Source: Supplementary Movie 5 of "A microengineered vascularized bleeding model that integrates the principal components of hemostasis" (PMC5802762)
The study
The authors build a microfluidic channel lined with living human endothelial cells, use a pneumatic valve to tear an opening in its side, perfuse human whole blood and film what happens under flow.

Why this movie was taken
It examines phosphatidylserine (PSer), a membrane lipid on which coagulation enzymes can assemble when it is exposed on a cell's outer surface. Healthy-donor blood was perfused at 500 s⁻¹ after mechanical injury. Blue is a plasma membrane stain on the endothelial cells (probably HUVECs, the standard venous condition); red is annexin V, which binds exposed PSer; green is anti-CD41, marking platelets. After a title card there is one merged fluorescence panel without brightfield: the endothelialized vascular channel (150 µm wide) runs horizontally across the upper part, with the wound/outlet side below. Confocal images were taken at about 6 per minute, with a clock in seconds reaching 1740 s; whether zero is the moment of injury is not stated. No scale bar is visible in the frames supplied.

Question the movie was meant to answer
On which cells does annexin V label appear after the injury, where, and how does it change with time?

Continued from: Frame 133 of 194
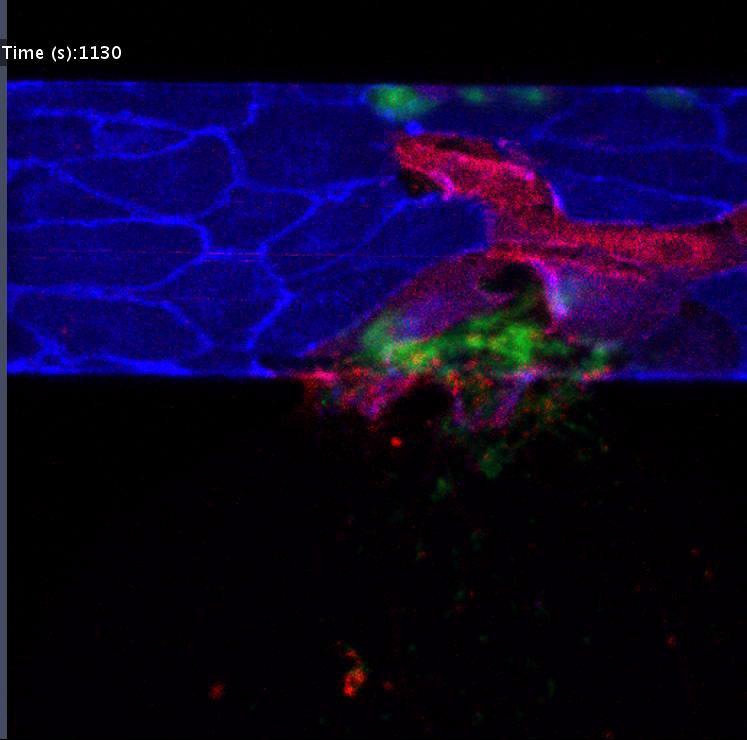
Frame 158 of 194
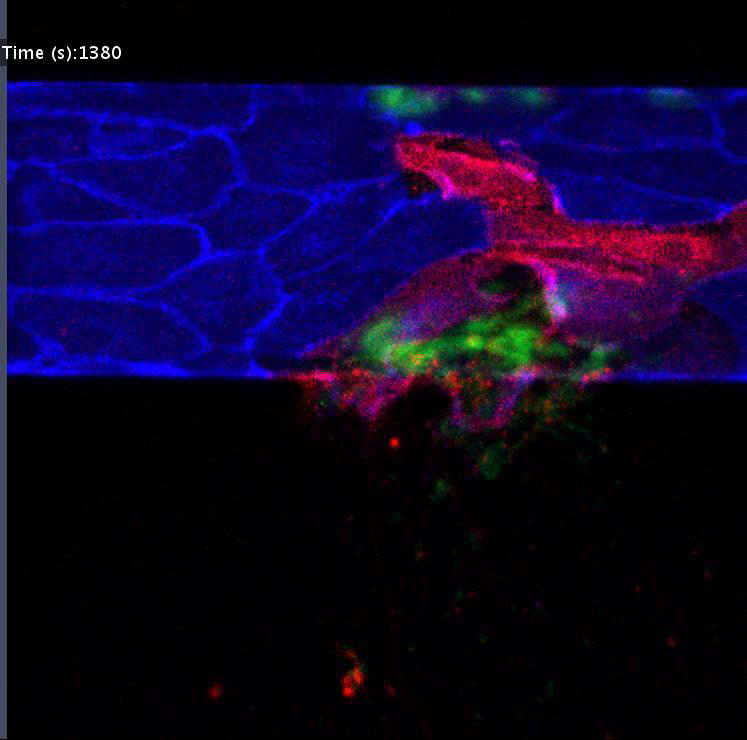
Platelets are filling the last unlabelled part of the gap: faint CD41 in its apex strengthens from about 1140 s, keeps its place and approaches a steady level by 1300 s. The deposit is partly separate from the main mass. This suggests fresh capture from flowing blood on exposed matrix or unseen fibrin, rather than only outward growth of the existing edge, though the two could connect out of plane. It carries little annexin V, so platelets are probably adhering there without becoming strongly procoagulant. Because the companion brightfield recording shows outflow already stopped, this reinforces a closed wound on its lumen side.

The injured endothelial cells continue to gain annexin V inside the same borders, by about a fifth above their neighbours, and the gap-flanking cell gains about a third. Distant neighbours are still negative more than 20 minutes after the tear, so strong exposure remains confined to cells hit early. A faint new CD41 patch starts beside the far end of the longest injured cell. Outlet deposits barely change.

Passing annexin V streaks at 1210, 1260 and 1350 s suggest the lumen remains perfused. The apex is only partly CD41-filled at the end of the interval.

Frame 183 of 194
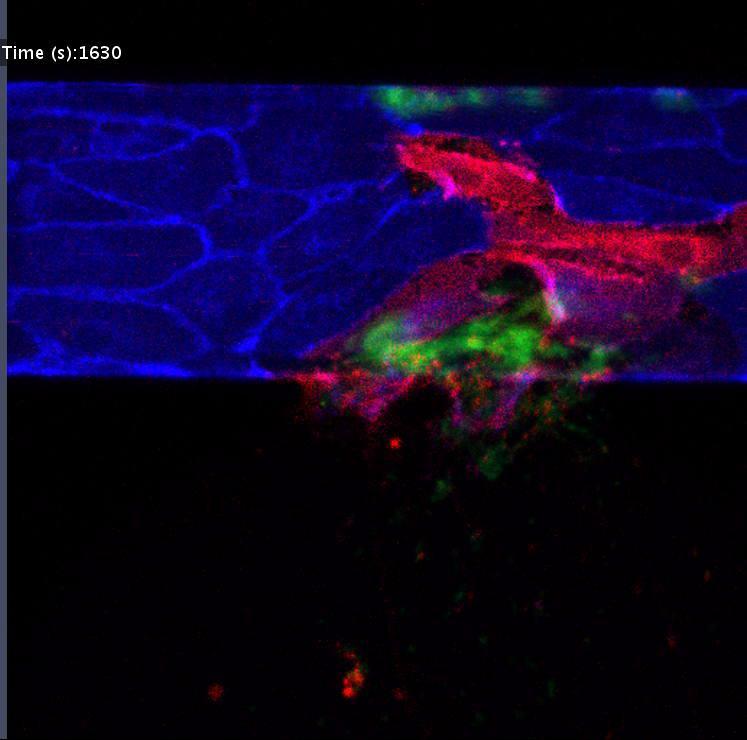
Platelet capture in the plug has almost levelled off, while phosphatidylserine exposure still rises slowly on the cells injured early. The deposit in the gap's apex persists but hardly grows, and part of the apex still lacks CD41. Along the opposite wall, separate CD41 patches merge into a more continuous band with little annexin V. The clearest growth is the small CD41 patch beside the far end of the longest injured cell, which more than doubles. It sits where injured and negative cells meet and carries some annexin V, so platelets are probably finding an adhesive defect at that border.

Annexin V rises by about a tenth on the injured cells and the gap-flanking cell. It also marks two small membrane-stained dots at an injured cell's edge, perhaps blebs or fragments becoming accessible to the probe. The wall-side cell that has been losing membrane stain beside the wound stays almost annexin V-free, and distant neighbours remain negative.

Thin lumen streaks with some CD41 signal at 1420 and 1460 s suggest platelets are still flowing past, so local supply has not stopped. The companion brightfield recording shows no renewed bleeding, so the slowdown reflects a stable, sealed plug.

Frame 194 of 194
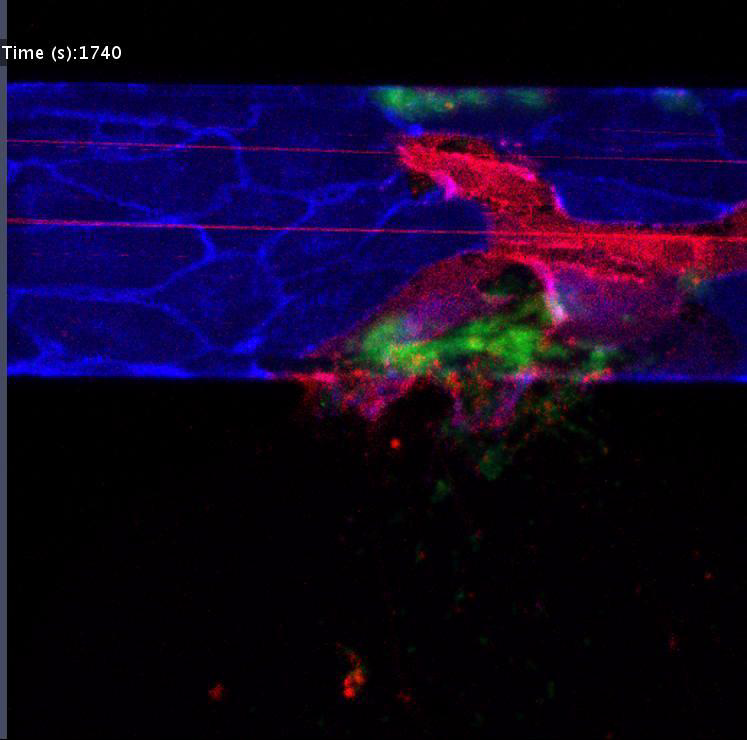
The wound ends sealed, with its platelet mass essentially unchanged over the last 110 s. The apex is still only partly CD41-filled and the notch between the flaps stays unlabelled, but the companion brightfield recording shows a fragment occupying that notch and no red cells escaping, so missing label there does not mean an open channel. Two bright annexin V streaks span the channel at 1740 s, suggesting that phosphatidylserine-bearing particles still flow past.

Annexin V on the injured cells creeps up a few per cent more, so it has slowed without clearly reaching a plateau. On the opposite-wall platelet band a faint annexin V punctum roughly doubles in brightness between 1710 and 1720 s and stays put to the end, probably a platelet turning procoagulant or a captured vesicle. A brighter spot farther along at 1690 s is gone by 1700 s, so that one was probably transient contact.

Annexin V therefore labels both cell types: whole injured endothelial cells at and beyond the wound margin, rising fastest early and then more slowly, and a punctate minority of platelet-associated sites, mainly along the wall line and flaps. Distant endothelium stays negative. Both could support coagulation enzymes, but thrombin and fibrin were not imaged.

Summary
This vessel limits bleeding by combining an endothelial barrier with platelets that stick where it fails. From other work, cells exposing phosphatidylserine give coagulation enzymes a membrane to assemble on. At 10–60 s the endothelium is continuous and nearly annexin V-negative although blood is flowing. It tears between 60 and 70 s, the gap widens by 80 s, and torn flaps extend through the wall by 90 s, when the first CD41 appears. Annexin V is already faintly visible on injured endothelial cells at 110 s. By 210 s platelets occupy part of the gap and flaps. The companion brightfield recording of this same wound shows red cells escaping at 90 s, thinning from about 240 s and stopping by about 290 s, without renewed bleeding. To about 380 s the plug thickens on the lumen side and annexin V puncta multiply at the wall line. Platelet growth then slows; the gap's apex gains CD41 from about 1100 s and the plug is stable by 1740 s. Annexin V on injured endothelium keeps rising throughout.

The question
Annexin V labels both cell types. Whole endothelial cells label most strongly: those torn at the wound and others deeper in the monolayer that lost membrane stain at 80 s. Label is faint at 110 s, about three times that of neighbours by 210 s, and still rising about a third between 1130 and 1740 s, with the rate falling. Cells flanking the gap stay weaker and distant cells negative. CD41 deposits carry mainly puncta along the wall line and flaps; the lumen-side core gains label slowly but stays at about half the wall-line level. The movie answers clearly where and when endothelium labels (frames 31, 41, 133, 194), but only partly for platelets, because puncta could be vesicles or endothelial fragments. It cannot separate scrambling from rupture, and frame 28 says nothing about either label because those channels were nearly blank. Vessel-wall label outside the platelet mass was also seen after laser injury in mice (PMC10231993).

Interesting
1. Membrane-stain loss at 80 s marks several cells that later label strongly, some away from the gap, while close neighbours stay negative. Another cell beside the wound loses stain slowly and stays almost annexin V-free. Tearing force may rupture selected cells, with annexin V then reaching inner membrane. The order is clear, the mechanism uncertain. Add an impermeant DNA dye and a calcium reporter, and compare TMEM16F-deficient endothelium.

2. Platelets collect along the opposite wall, first in a gap present before the tear (from about 210 s, though blood had passed it since 10 s), then in separate patches that partly merge, with little annexin V. Exposed matrix or activated endothelium could capture them. I am confident of the deposits, not the cause. Stain collagen and von Willebrand factor, block each, and include uninjured channels.

3. Bleeding stops by about 290 s, yet annexin V on the injured cells is then only about a quarter of its final level above background. Most of the detected exposure therefore follows sealing, although slow probe binding could delay the signal. Within the plug, annexin V favours the wall and flaps over the CD41-rich lumen side; stronger stimulation there is plausible, but trapped debris could contribute. Test with z-stacks, a thrombin sensor, fibrin labelling and thrombin inhibition.

